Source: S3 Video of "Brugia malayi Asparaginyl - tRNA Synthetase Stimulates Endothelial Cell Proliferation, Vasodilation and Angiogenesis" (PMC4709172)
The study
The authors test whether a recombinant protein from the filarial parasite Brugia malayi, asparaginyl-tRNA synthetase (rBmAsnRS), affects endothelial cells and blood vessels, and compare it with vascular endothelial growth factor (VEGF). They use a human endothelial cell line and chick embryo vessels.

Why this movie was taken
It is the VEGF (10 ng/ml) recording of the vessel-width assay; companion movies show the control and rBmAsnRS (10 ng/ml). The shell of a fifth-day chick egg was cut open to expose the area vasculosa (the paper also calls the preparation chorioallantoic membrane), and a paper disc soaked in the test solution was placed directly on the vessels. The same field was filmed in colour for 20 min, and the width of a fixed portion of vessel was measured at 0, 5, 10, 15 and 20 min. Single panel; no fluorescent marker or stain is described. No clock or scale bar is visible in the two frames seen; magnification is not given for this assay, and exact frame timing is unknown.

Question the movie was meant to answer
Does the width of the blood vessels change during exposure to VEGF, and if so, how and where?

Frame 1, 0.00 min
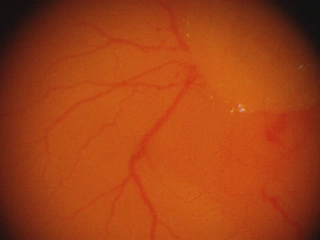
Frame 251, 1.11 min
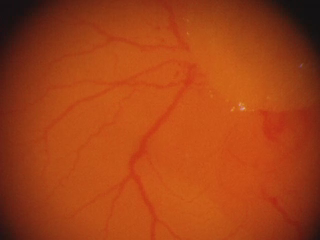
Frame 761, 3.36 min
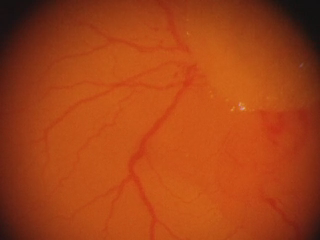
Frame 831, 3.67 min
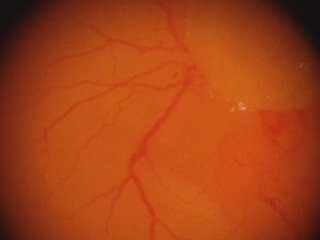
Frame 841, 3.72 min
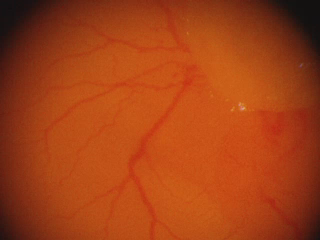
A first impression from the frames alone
The heart's apparent filling cycle runs, holds for about ten minutes, then restarts in the opposite order; smooth cooling does not readily explain this. Seen: the limb fills before the lower chamber in the first 2.5 min, the outline then stays nearly unchanged to about 12.5 min, and from there the lower chamber fills before the limb about every 2 min. The palest times of the lower chamber (about 12.9, 15.4, 17.3 and 19.4 min) give intervals of 2.5, 1.9 and 2.1 min, so the restarted cycle appears fairly abruptly at nearly full speed. Inference: a regular beat sampled by sparse frames can run forward, stand still or run backward. A beat rate drifting steadily should slow, turn and speed up gradually, so a long plateau with fast slipping on both sides suggests step-like changes, either in the pacemaker (a nearly constant rate, then a small shift) or in the camera's real frame timing. The nearly fixed phase also implies a very stable rate in an opened egg, where temperature normally changes heart rate strongly (established knowledge). VEGF, cooling and disc contact cannot be separated here.

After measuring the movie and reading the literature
Slow, reversing heart cycle is probably a sampling illusion
In one filmed chick embryo the heart seems to fill slowly, hold and then run backwards, most likely because the frames examined are too sparse to show each beat; a fairly sudden slip between beat rate and frame timing near minute 12.5 remains, and it may come from the heart or from the video.

Two tests that would decide this could not be run: viewing the frames between the kept ones (only every eighth is decoded) and reading timestamps. What follows concerns one embryo.

The heart, half hidden by the paper disc, does show the slow changes described. In the one early pass, blood darkens the limb before the lower chamber; in three of three late passes the lower chamber darkens first. The images trace the same kind of closed path of shapes in opposite senses early and late. A shuffling test on loop area agreed in sign but was weak.

A heart that truly filled so slowly would not be expected to replay its shapes in reverse. The likely explanation, at about 90%, is sampling: if nearly a whole number of beats fits between kept frames, a steady beat appears to crawl, stop or reverse. The rBmAsnRS heart, filmed in the same assay, changes almost completely between kept frames and shows no slow cycle. The control film has a disc pulsation whose apparent interval shortens irregularly. Neither movie repeats the hold and reversal, and their sampling differs.

Measurement changes the reader's account in two ways. The hold is not flat: it creeps forward about 0.4 to 0.5 cycle before turning back, although the embryo slides about ten pixels and blurs this estimate. Its beginning is gradual. Its end, however, is sharp. At about 12.5 minutes the slip goes from near zero to -0.45 cycle per minute within about half a minute. This held with two templates and three settings, simulated gentle changes were recovered as gentle, and raw image distance shows it without a template. The second template is less exact, and constant speed later is partly built into the method.

So steady cooling alone does not readily give the break, as the reader said, but the claim of two abrupt ends fails. The whole drama needs a relative change of only about 3% divided by the unknown number of beats per sample. The cause is untested. A small pacemaker step, an abrupt temperature change or a shift in video timing would look alike; no brightness or position jump accompanies it, which does not exclude a timing shift. One VEGF movie cannot show a VEGF effect.

The paper measures only vessel width; Fig 7 shows no heart. Aliasing of embryonic hearts is already a stated hazard. I score the slow cycle as a sampling artefact, leaving one unresolved step. Decoding every frame with timestamps would settle it.

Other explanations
1. Truly slow filling every 2 min, about 8%. For: kept frames change smoothly, and skipped frames were not seen. Against: same shapes in reverse order later.

2. Frame-timing change (dropped frames, editing), about 40% for the 12.5 min break. For: 1.5%/n is enough; the break is sharp; frame rate is not stated in the passages read, which call the films time lapse. Against: no brightness or position jump at 12.5 min; no duplicate kept frames. Neither excludes it.

3. Smooth cooling alone, about 10% for the break. For: right sign, and the plateau start is gradual. Against: break width of 0.5 min or more fits about three times worse with the first template (0.0185 vs 0.0064), more weakly with the second (0.0233 vs 0.0194); uniform drift over the whole film fits poorly, though that phase curve missed the early cycle.

4. Small abrupt pacemaker or temperature step, about 50% for the break. For: sharp, no image change. Against: one event, no independent clock.

5. VEGF effect on rate: not testable (one VEGF movie).

6. Embryo sliding under the disc: explains part of the plateau creep and perhaps the 6.5 min step, not the ordered reversal.

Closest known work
PMC7720908 (opened), nearest: states that strobed imaging of the beating zebrafish heart is subject to aliasing, so observed motion cannot be trusted as the true sequence. Same: undersampled embryonic heart. Differs: zebrafish; passages read give no hold-and-reverse record or rate drift.

PMC6429056 (opened): chick embryo heart rate, 236 beats/min on day 5 in its table (120 in its abstract). Same organism and age; passages read give no minute-by-minute rate.

PMC10949066 (opened in part): duck embryo heart rate during short cooling, days 13-18. Different species, age and coarser timing.

PMC2664803: search result only, not opened.

Nothing closer was found for stepwise rate change, chick cooling or VEGF; the search covers titles and abstracts only. Left as new: only one unexplained step in beat-versus-frame timing in one embryo.

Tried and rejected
Plain image decomposition was dominated by drift and the bump; replaced by drift-corrected shapes. Whole-film template matching missed the early cycle (slope -0.045 against +0.5 by loop angle), so its early part and its first breakpoint were discarded. Loop-area shuffling was weak. Single-frame stepping failed. Compression periodicity did not give the true frame rate. Running beat frequency in the rBmAsnRS film was unstable (0.24-0.39 cycle per 10 frames), so beats per sample could not be fixed.

